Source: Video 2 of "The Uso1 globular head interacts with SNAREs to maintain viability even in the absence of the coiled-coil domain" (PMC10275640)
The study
The authors use genetics, live imaging and biochemistry in the filamentous fungus Aspergillus nidulans to study Uso1, a protein (p115 in animals) that acts in traffic between the ER and the Golgi, and how it relates to the small GTPase RAB1 and to SNARE proteins.

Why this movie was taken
It is part of the basic description of where Uso1 is in living hyphae. Uso1 is tagged with GFP at its own gene; no treatment is mentioned. It is a 4D recording (x, y, z, time): a Z-stack was taken every 2.6 s, so that the depth of the cell is covered and not one focal plane only. Single panel. Cyan is presumably the Uso1-GFP signal and the red line presumably the outline of the hypha; the paper does not explain these colours. Scale bar 5 µm. The printed clock runs from 00:00 to 03:02 (min:s). The file has about 71 distinct frames, with repeats.

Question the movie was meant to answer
How is the Uso1-GFP signal distributed in the hypha, and what does it do over time when the depth of the cell is recorded?

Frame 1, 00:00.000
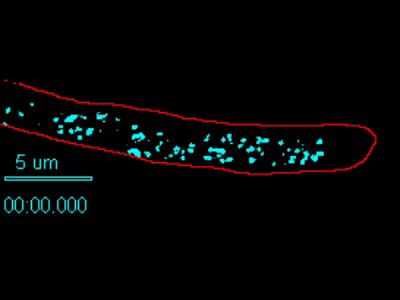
The cell is the tip compartment of an *Aspergillus nidulans* hypha, which grows only at its rounded apex and must keep sending membrane and wall-building enzymes there. That cargo leaves the ER in COPII vesicles and enters the Golgi, which in this fungus is known to be not a stacked ribbon but many separate cisternae scattered through the cytoplasm, each maturing from early to late. Uso1, like p115 in animals, is a long coiled-coil tether thought to act with RAB1 to hold incoming carriers near early Golgi membranes until SNAREs fuse them. Uso1-GFP, made from its own gene, should therefore mark where this tethering machinery gathers, and the Z-stacks test whether those sites persist, move or come and go.

At the start, Uso1 is concentrated at several dozen discrete sites spread along the hypha, as expected for dispersed early Golgi. Most are submicron spots; the longer ones may be larger cisternae or neighbours overlapping in projection. The foremost sites stop about 3 µm behind the apex, so Uso1 is not accumulating where exocytosis is expected, which fits an early secretory role. Sparser stretches farther back may be occupied by nuclei or vacuoles, but neither is labelled. The signal looks thresholded, so a diffuse cytosolic pool cannot be excluded.

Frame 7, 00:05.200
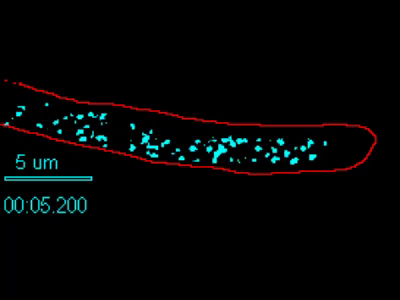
Uso1 stays gathered at many separate sites, but individual sites shift or change shape within a single 2.6 s step, so most cannot be matched with confidence from one stack to the next. In *A. nidulans*, a Golgi cisterna is known to take far longer than this to mature, so wholesale replacement is unlikely. More probably, cisternae are jostling over short distances while Uso1 exchanges with the cytosol. Because the signal looks thresholded, dim sites may also seem to appear or vanish.

Some sites probably do persist: one bordering the sparse stretch moves only about 0.2 µm, while the large patch by the nearby wall gives way to smaller ones. An irregular cluster forms farther forward, which could be clustering, fusion or overlap in projection.

The regional pattern holds: the sparse stretch remains, perhaps kept clear by a large organelle, and Uso1 still stops nearly 3 µm behind the apex. The sites therefore move locally, with no sign of net delivery to the tip.

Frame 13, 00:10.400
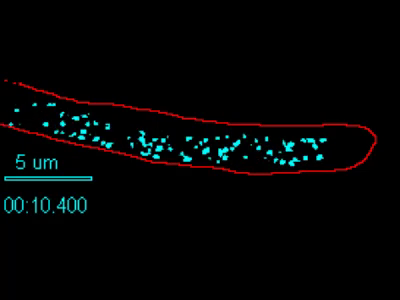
The Uso1 sites keep rearranging locally, and the irregular cluster in the mid-hypha proves short-lived. It is already split into smaller sites 2.6 s later, and these remain separate or only partly joined at 10.4 s. Of the explanations offered earlier, this weakens lasting fusion and favours brief contact or overlap in projection, as expected for independent cisternae.

Near the tip, some sites can probably be followed. The foremost one stays almost in place, about 3 µm behind the apex, while a neighbour near the opposite wall creeps some 0.3–0.4 µm forward in 5.2 s. Sustained microtubule transport in this fungus is typically micrometres per second, so this looks more like cytoplasmic jostling or restrained movement, although short runs between stacks would be missed. Uso1 thus probably stays with at least some cisternae over several seconds.

The sparse stretch narrows slightly but persists, and no Uso1 sites enter the apex.

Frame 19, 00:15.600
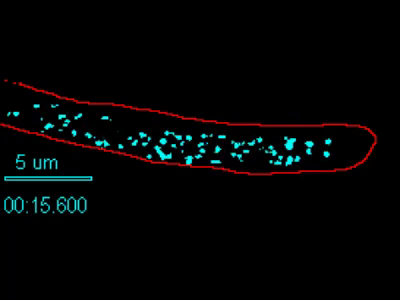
Uso1 stays on at least some sites for several seconds while those sites move slowly. A large patch behind the tip stays within about 0.2 µm of its position for 5.2 s, its arms drawing in to a more compact shape, as one cisterna or a tight group might do. The two leading sites probably creep forward 0.3–0.4 µm, so the front now lies about 2.6 µm behind the apex. This revises the impression of a fixed front, but is still far slower than typical sustained microtubule transport.

In the mid-hypha, two sites that had remained separate are bridged in the last 2.6 s by an elongated, L-shaped signal. The cisternae may be touching or fusing, but overlap in depth would look the same, and the earlier cluster soon came apart.

A site also appears in the sparse stretch beside the wall, while the rest stays clear. If a large organelle lies there, Golgi elements can probably slip past it, so it is at most a partial obstacle.

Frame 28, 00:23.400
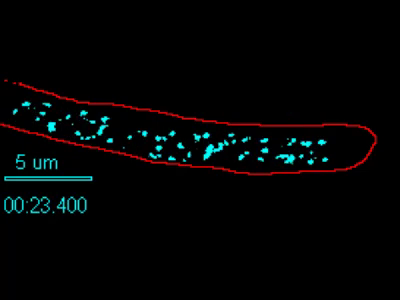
Uso1 sites in the mid-hypha meet again, this time for longer. The L-shaped bridge from the last note is replaced by a compact site within 2.6 s, again favouring brief contact or overlap, but a larger cluster forms just ahead. A prominent body remains there for the next two stacks, drifts roughly 0.5 µm tipward and finally joins an oblique string of sites. Several cisternae may be tethered or aligned along a shared track. Fusion cannot be excluded, but its repeated reshaping suggests a loose association.

Near the tip, a patch by one wall probably persists throughout, shifting by only about 0.4 µm. The front fluctuates and ends about 2.8 µm behind the apex, so the earlier creep was not sustained advance.

Farther back, sites partly fill the previously sparse stretch and form an arc beside a small clear area, perhaps curving around an unlabelled organelle. The stretch was therefore not firmly excluded to Golgi.

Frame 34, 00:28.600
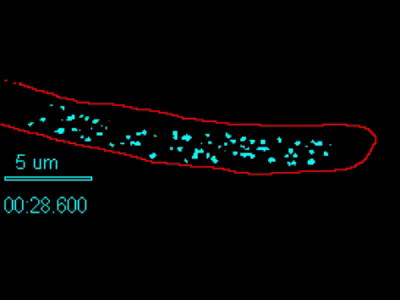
The associations between Uso1 sites come apart, suggesting that the larger patches are mostly loose groups of cisternae. In the mid-hypha, the prominent body and oblique string first become a star-shaped cluster, which then gives way within 2.6 s to several separate sites. Near the tip, the patch by the wall holds together until 26.0 s and then breaks into about four smaller sites. That makes a tight group, or overlap in depth, likelier than the single cisterna allowed for earlier, although fragmentation or Uso1 loss from connecting membrane could look similar.

A compact site just ahead of that patch barely moves for 5.2 s, whereas its neighbour shifts about 0.3 µm sideways, so nearby cisternae are probably restrained to different degrees.

Farther back, a large site probably advances about 0.5 µm and the rearmost cytoplasm loses sites, possibly through local flow. The arc disperses, weakening the idea that it outlined a fixed organelle. The front stays about 2.6 µm from the apex, so this is not net delivery to the tip.

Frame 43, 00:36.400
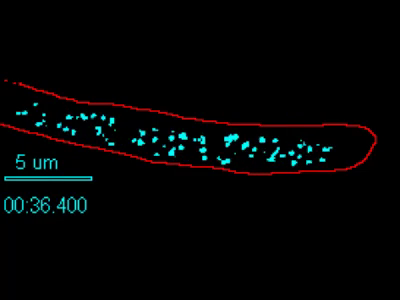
The Uso1 sites gather and loosen again, and one group now holds its place while reshaping. In the mid-hypha, a curved chain near one wall becomes a compact patch by 33.8 s and then a broader, lobed one, staying within a few tenths of a micrometre. Several cisternae probably remain close together, although partial fusion or overlap in depth could look the same. Farther back, a strip about 1 µm long at 33.8 s resolves by 36.4 s into a row of about three sites, supporting the view that many elongated patches are aligned cisternae.

Two of the rearmost sites stay nearly still from 31.2 to 36.4 s, so Uso1 probably persists on them for at least 5 s. Sites thus reoccupy the rear, and its earlier loss was a passing fluctuation.

The sparse stretch behind the mid-hypha, which sites had been crossing, clears again to about 1 µm wide, at nearly the same place as in the first stacks. Its return is better explained by something occupying that cytoplasm than by chance. In *A. nidulans*, regions devoid of Golgi cisternae are known to correspond to nuclei [PMC5880334], so an unlabelled nucleus is the likeliest candidate. The front ends about 2.5 µm behind the drawn apex, a few tenths of a micrometre nearer than at the start but within its own fluctuation.

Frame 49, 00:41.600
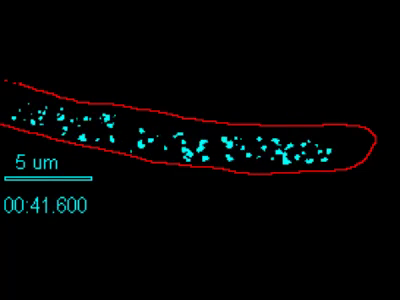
The Uso1 sites keep regrouping, but several hold their positions, so mobility differs between neighbours. The foremost site remains recognisable through all three stacks, shifting by only about 0.2 µm and ending roughly 2.6 µm behind the apex; a second, nearer the opposite wall, joins it at 39.0 s and then stays put. Just behind, by that wall, the compact site that was already still at 23.4–28.6 s remains in place, moving within about 0.3 µm over 18 s. Probably Uso1 stays on these early Golgi cisternae while some local attachment or crowding restrains them.

The lobed mid-hypha group separates into two bodies by 39.0 s, which then touch again without leaving the area. That favours neighbouring cisternae over one fused compartment. Just behind, two sites give way to a C-shaped signal, which is replaced within 2.6 s by a chain nearer the opposite wall. A curved or fenestrated cisterna is possible, but brief alignment or overlap in depth fits better. Nearer the tip, several sites draw into a branched cluster, too new to call fusion.

The gap behind the mid-hypha group persists, strengthening the case for an unlabelled organelle there, though chance spacing remains possible.

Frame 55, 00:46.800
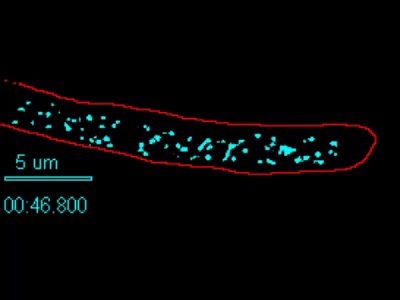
The Uso1 sites keep changing partners, but a few groups now persist long enough to look like more than chance overlap. Near the tip, the branched cluster loses its wallward arm by 44.2 s, while its core stays put and becomes a compact patch almost 1 µm long. Cisternae may be tightly associated there; fusion remains possible, but the outline alone cannot show it.

In the mid-hypha, the two lobed bodies draw apart by 44.2 s, again favouring separate neighbours. By 46.8 s an oblique, branched strand about 1.4 µm long occupies nearly the same place. Alignment along a shared cytoskeletal track or a tubulated membrane could produce it, but overlap in depth could too. A compact site nearby shifts less than about 0.2 µm throughout, so Uso1 probably remains on it.

The gap behind the mid-hypha also persists. The front edges to about 2.2–2.3 µm from the apex, slightly closer than before, but earlier creeps reversed and the apex itself remains free of detectable Uso1 sites.

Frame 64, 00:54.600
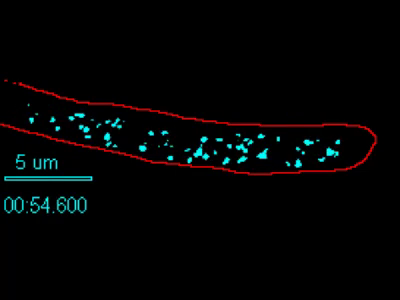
The near-tip group comes apart, which supports a loose association of cisternae over stable fusion. Its core holds position until 49.4 s, splits into parallel pieces by 52.0 s, and by 54.6 s leaves a clearing over 1 µm wide, while another group gathers nearer the tip. Uso1 loss from the membrane could contribute. The oblique mid-hypha strand is replaced by separate sites within 2.6 s, making a lasting membrane tubule unlikely.

By contrast, a compact site by the nearby wall stays recognisable for all 7.8 s and shifts only about 0.2 µm, so Uso1 probably persists on that cisterna. Deeper in, another probably persists while a neighbour joins it.

The early Golgi population is now creeping tipward as a whole. The front is about 2.1 µm from the drawn apex, nearly 1 µm closer than at the start, and the Golgi-poor gap behind the mid-hypha has moved forward by some 0.7 µm. That shared speed, near 0.8 µm/min, is close to the known extension rate of these hyphae, about 1 µm/min [PMC5880334]. The cytoplasm is therefore probably keeping pace with tip growth, although the outline never moves and a slow shift of the whole hypha would look the same.

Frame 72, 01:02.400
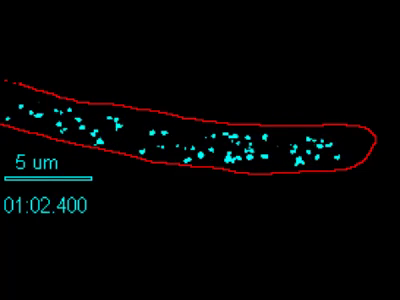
Uso1 now shows its clearest persistence, on sites bordering the sparse stretches of cytoplasm. Three sites just ahead of the gap behind the mid-hypha (a pair plus one near the opposite wall) keep their arrangement through all four stacks, each shifting only about 0.2 µm. Two more at the forward edge of the mid-hypha behave similarly, although one reshapes. Uso1 therefore probably stays on individual early Golgi cisternae for at least 7.8 s, perhaps restrained by local attachment. Isolated sites are also easier to match, so crowded ones may persist equally.

Between these, sites regroup as before. A curved strand about 1 µm long at 59.8 s is gone by 62.4 s, when a lobed body lies just behind its position; shuffling or overlap in depth remains likelier than a stable tubule.

The gap has now lasted nearly 30 s, further favouring an unlabelled obstacle. The front holds 2.0–2.2 µm from the drawn apex, so its recent advance has neither reversed nor clearly continued. That would fit Golgi slowly following tip growth, which the fixed outline cannot confirm.

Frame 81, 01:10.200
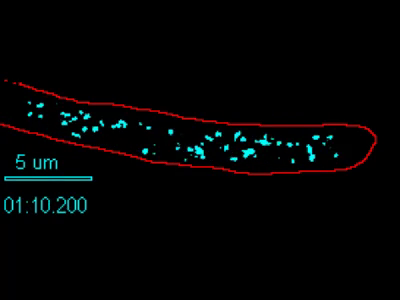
The Uso1 sites differ in how long they hold together. Behind the mid-hypha, one of the three persistent sites, the one near the opposite wall, again shifts only about 0.2 µm. It can be traced back to 46.8 s, so Uso1 probably remains on that cisterna for more than 20 s. Its two companions give way to a row of about four small sites by 65.0 s, then scatter; each may have been several elements, though fragmentation is possible.

In the mid-hypha, two neighbouring bodies are replaced at 67.6 s by a ring-like signal about 0.7 µm across, then by a compact body at nearly the same place. That could be a curved or fenestrated cisterna, or neighbours closing up; fusion remains unproven.

The gap behind the mid-hypha narrows to roughly 0.6–0.8 µm as small sites enter along one wall, while its middle stays clear. Golgi elements can probably pass beside or above whatever lies there. Small sites also spread into the clearing behind the near-tip group. The front stays about 2.2–2.4 µm from the drawn apex, giving no further sign of advance in this interval.

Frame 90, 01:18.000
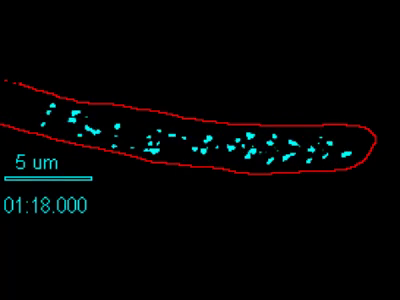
The early Golgi population now reaches closer to the drawn apex than at any time so far. The foremost Uso1 site is small at 72.8 s; by 75.4 s the front lies about 1.3 µm from the apex, and at 78.0 s, at about 1.4 µm, it is a larger elongated signal. A jump of nearly 1 µm in about 5 s is too quick for hyphal growth alone, so a cisterna may have moved forward or newly gained Uso1, on top of the slow common advance.

The rearmost sites also end roughly 0.7 µm farther forward. Most bodies between shift less, as expected if individual movements are far larger than a common drift of about 0.1 µm in this time. The long-lived site near the opposite wall probably persists, drifting about 0.4 µm tipward and gaining neighbours. Nearer the tip, a large patch stays within 0.2 µm for 7.8 s, becoming compact, then two-lobed: probably one cisterna or a tight pair.

The gap behind the mid-hypha widens again to about 1.3 µm and now lies some 0.8 µm farther forward than at the start. An unlabelled nucleus or similar organelle moving tipward with the Golgi around it would explain both its return and its travel.

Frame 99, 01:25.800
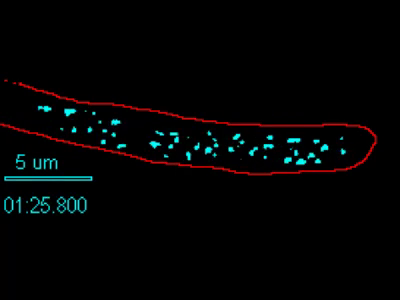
Neighbouring early Golgi cisternae now appear to move independently, so local motion outweighs any shared flow over these few seconds. A compact Uso1 site near one wall, several microns behind the apex, persists through all four stacks and drifts about 0.3 µm rearward. A site near the opposite wall probably travels about 1 µm tipward in the same 7.8 s. At roughly 0.13 µm/s this is slow for sustained motor transport, so restrained or intermittent movement is likelier. Both are several times faster than, or opposite to, the slow tipward creep of the whole population.

Between them, the large two-lobed patch opens into a hooked shape about 1 µm across at 83.2 s, then gives way to smaller pieces. This favours a tight group over one cisterna, though fragmentation remains possible.

The foremost site probably persists too, so the recent advance was not momentary. It holds about 1.5 µm from the drawn apex until 83.2 s, then shrinks and slips back about 0.2 µm, perhaps losing Uso1. Small sites enter the gap behind the mid-hypha before it clears again to about 1.4 µm, so any obstacle there is passable.

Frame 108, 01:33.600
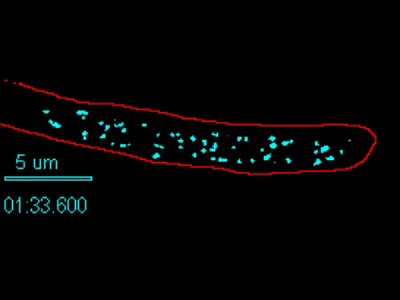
The early Golgi cisternae are restrained near the tip while farther back some probably move together. Behind the apex, two Uso1 sites hold position within about 0.2 µm through all four stacks, though neighbours join one of them. Just behind, a cross-shaped cluster at 88.4 s soon separates, and by 91.0 s a clearing about 1 µm wide has opened, again suggesting loose association.

In the rear, a large patch by one wall probably advances about 1 µm in 5.2 s, then slips back 0.3 µm. A site nearer the opposite wall advances about 0.6 µm. Local cytoplasmic flow could carry both, as could independent movements, but the still sites ahead argue against flow along the whole hypha.

A faint speck in the gap behind the mid-hypha stays put for 5.2 s and grows by 93.6 s. A cisterna may be gaining Uso1, or rising above the display threshold. The front's recent advance has largely reversed: only flickering specks lie nearer the apex than about 2 µm.

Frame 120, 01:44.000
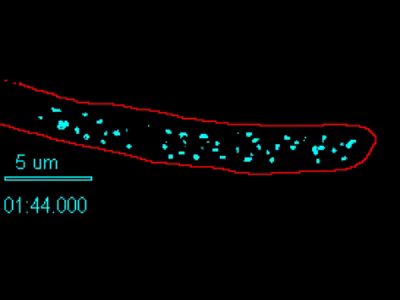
The foremost early Golgi reach toward the apex again, so the retreat in the last note was another fluctuation. The leading Uso1 site lies about 1.9 µm from the apex at 98.8 s, sites reappear nearer the apex at 101.4 s, and by 104.0 s an elongated body about 0.7 µm long ends about 1.2 µm from it. Cisternae may have moved in and gathered, or gained Uso1. Slow following of tip growth remains the likelier background, though the fixed outline cannot prove it.

Farther back, a large patch at 96.2 s is replaced within 2.6 s by separate sites, while several sites just ahead of it hold nearly still from 98.8 to 101.4 s before two drift about 0.2–0.3 µm tipward. This again suggests loose association between independent cisternae.

Toward the rear, one site probably persists throughout, advancing about 0.5 µm and then staying put until it becomes a larger, lobed body, perhaps with added neighbours.

The enlarged speck in the gap behind the mid-hypha does not last there, so lasting Uso1 recruitment looks unlikely. The gap stays about 1.4–1.8 µm wide and now lies some 1.5 µm farther forward than in the first stacks. It has therefore kept pace with the Golgi front, again consistent with an unlabelled nucleus carried tipward.

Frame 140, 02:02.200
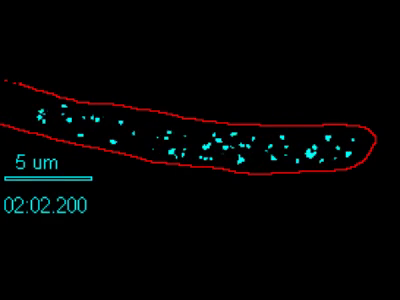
Uso1 now shows some of its longest persistence, probably because some early Golgi cisternae stay anchored while others shuffle. About 2.5 µm behind the apex, a site seen from 01:49.2 to 02:02.2 shifts only about 0.2 µm. In the rear, the large patch probably persists until at least 01:59.6, shifting about 0.3 µm but shrinking. It may be shedding neighbours, or losing Uso1 as a cisterna matures.

Near the tip, a crescent at 01:51.8 gives way to a shorter body within 2.6 s, then to separate sites, so a stable curved cisterna is unlikely. A new cluster forms near that place by 02:02.2. The foremost sites regroup repeatedly, yet the front stays 1.2–1.5 µm from the drawn apex for 18 s, its most sustained forward position.

The gap behind the mid-hypha is entered by a few sites around 01:49.2 to 01:54.4, mostly toward its edges, and is clear again by 02:02.2 at almost the same place. Its forward travel has now nearly stopped, just as the front has. That shared halt fits one advancing cytoplasm with an unlabelled organelle in it, and sites passing beside or above the organelle would explain the brief filling.

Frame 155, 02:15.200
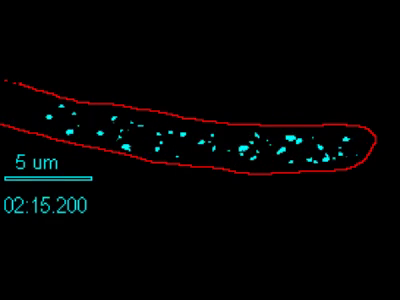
Nearby early Golgi cisternae drift slowly in opposite directions, further evidence that local forces dominate their movement. Along the same wall behind the mid-hypha, two Uso1 sites are probably followed through all six stacks: one slips about 0.6 µm rearward, while the next moves about 0.75 µm tipward. These net speeds, near 0.05 µm/s, are far below sustained motor transport and suggest loose tethering, crowding or brief opposing pulls.

A site by the wall near the apex also lasts the full 13 s, settling back about 0.4 µm and becoming larger. Uso1 thus probably stays on some cisternae despite any exchange with the cytosol. Only specks reach nearer the tip, about 1 µm away.

Elsewhere, groups remain transient. The near-tip cluster breaks up by 02:04.8, and a broad body about 5 µm behind the apex at 02:12.6 is drawn out into an oblique strand by 02:15.2, more like loosely packed neighbours than one fixed compartment. Some sites cross the Golgi-poor gap at 02:10, but most of it is clear again 2.6 s later, so whatever lies there does not seal the hypha.

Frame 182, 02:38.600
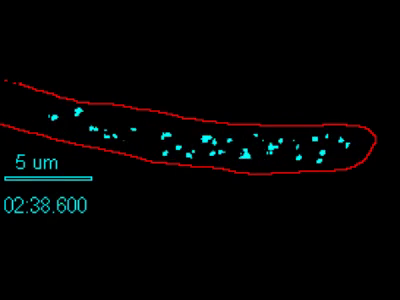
The early Golgi in the mid-hypha first scatter and then gather. About 7 µm behind the apex, a curved Uso1 group at 02:17.8 loosens into roughly eight small sites by 02:25.6. These are replaced at 02:30.8 by a branched cluster over 1 µm wide, then by one compact body that stays within about 0.2 µm until 02:38.6. Close packing of cisternae is the likeliest reading. Fusion, loss of Uso1 from the outlying members, or overlap in depth could look similar.

Elsewhere, groups still come apart: a large rear patch at 02:33.4 gives way to small sites by 02:38.6. By contrast, a site beside the rear wall probably persists from 02:23.0 onward, shifting only about 0.3 µm. Another, about 12 µm behind the apex, has held its place for nearly 30 s. Both again suggest local restraint.

That second site sits at the forward edge of the Golgi-poor gap, which clears to 1.5–2 µm wide about 13 µm behind the apex by 02:30.8. Shortly before, a few sites had passed through it mainly beside one wall, leaving its centre clear, as expected if an unlabelled nucleus fills much of the hypha there. The front fluctuates between about 1.1 and 1.8 µm from the drawn apex, without sustained advance.

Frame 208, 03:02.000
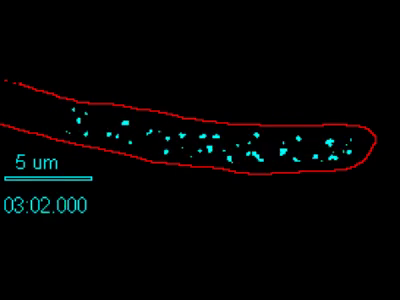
Early Golgi near the tip reshape again, while some farther back hold firm. About 4 µm behind the apex, two large Uso1 bodies stay nearly in place from 02:46.4 to 02:49.0. The one nearer the wall then becomes branched, moves inward and is about 0.8 µm across at 02:54.2, while the other remains separate and shrinks; 2.6 s later only smaller sites remain there. The large body was thus probably a brief packing of cisternae and not a stable fusion of the two.

The site beside the rear wall, followed since 02:23.0, probably persists until 02:51.6, nearly 30 s, then gives way to several small sites. It may have been a tight group, though fragmentation or Uso1 loss could contribute. About 14 µm behind the apex, another site probably persists from 02:46.4 to 03:02.0, shifting by only a few tenths of a micrometre. Another, about 12 µm back, stays put for at least 18 s.

The Golgi-poor gap near 13 µm is still clear at 02:59.4 and is entered by small sites at the end. The front holds 1.3–1.7 µm from the drawn apex. Its advance from 3 µm was therefore made in the first 1 min 45 s, at about 0.9 µm/min, and has since stopped. Fewer and smaller sites are now displayed, about half the initial signal area, so fading below the display threshold may explain some of the late losses.

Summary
Cargo leaving the ER is thought to be captured at early Golgi membranes by Uso1 acting with RAB1, before SNAREs drive fusion. Uso1-GFP stayed at several dozen discrete submicron sites throughout the hypha, as expected for dispersed early Golgi cisternae, which in *A. nidulans* are known not to be stacked (PMC5880334). No Golgi marker here confirms that identity.

Local arrangements changed within 2.6 s, yet many sites persisted: dozens can be followed for 13 s or more and several for over 20 s, such as one beside the Golgi-poor gap (00:47–01:13) and one by the rear wall (02:23–02:51). Larger groups came and went, such as the near-tip cluster (00:41–00:54), suggesting brief packing more than stable fusion.

On top of this jostling the whole population crept tipward at about 0.8–0.9 µm/min until about 01:45, then nearly stopped. The front went from 3 to about 1.3 µm behind the drawn apex, and a Golgi-poor gap moved with it from about 14.6 to 13 µm. The displayed signal area meanwhile halved, probably through bleaching below the display threshold, while that within 3 µm of the apex rose.

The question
The movie answers partly. Distribution is clear: in every stack Uso1 occupies scattered sites along the hypha, with none gathered at the apex (00:00, 00:28, 01:02, 01:33, 03:02). This argues against Uso1 collecting at the exocytic tip.

Behaviour over time is clearer than single stacks suggest. Sites move locally, regroup, and often last 10–30 s. The authors' separate recording of one Uso1 cisterna at 2 frames per second shows it appear, stay bright and fade over about 35 s, which agrees. Crowding, the 2.6 s interval, apparent projection of depth and fading still prevent exact residence times here, and recruitment cannot be separated from movement. Thresholding hides any cytosolic pool; the authors' faster Uso1-GFP movie shows a haze between sites.

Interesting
1. The population shifts tipward at a speed close to known hyphal extension, about 1 µm/min (PMC5880334), then halts (00:00–01:45, then to 03:02). Front, gap and average site movement agree, so fading does not explain it. Golgi may travel with the growing cytoplasm, but the outline is fixed and stage drift would look alike. Confidence: high for the shift, moderate for growth. Test: image a plasma membrane marker and a fixed bead alongside.

2. One gap, 1–2 µm wide, lasts the whole movie, travels with the population and is crossed only briefly by sites. In this fungus regions devoid of Golgi are known to correspond to nuclei (PMC5880334). Confidence: moderate. Test: add a histone marker.

3. Neighbouring sites differ in mobility (two near one wall drift oppositely at 02:02–02:15), and clusters form and separate within seconds (02:30–02:38). Some cisternae may be anchored, and Uso1 might help hold others together briefly, or this is crowding. Confidence: moderate for the behaviour, low for the cause. Test: faster volumetric imaging with an early Golgi membrane marker and an ER exit site marker, with cytoskeletal drugs and in *uso1* mutants.

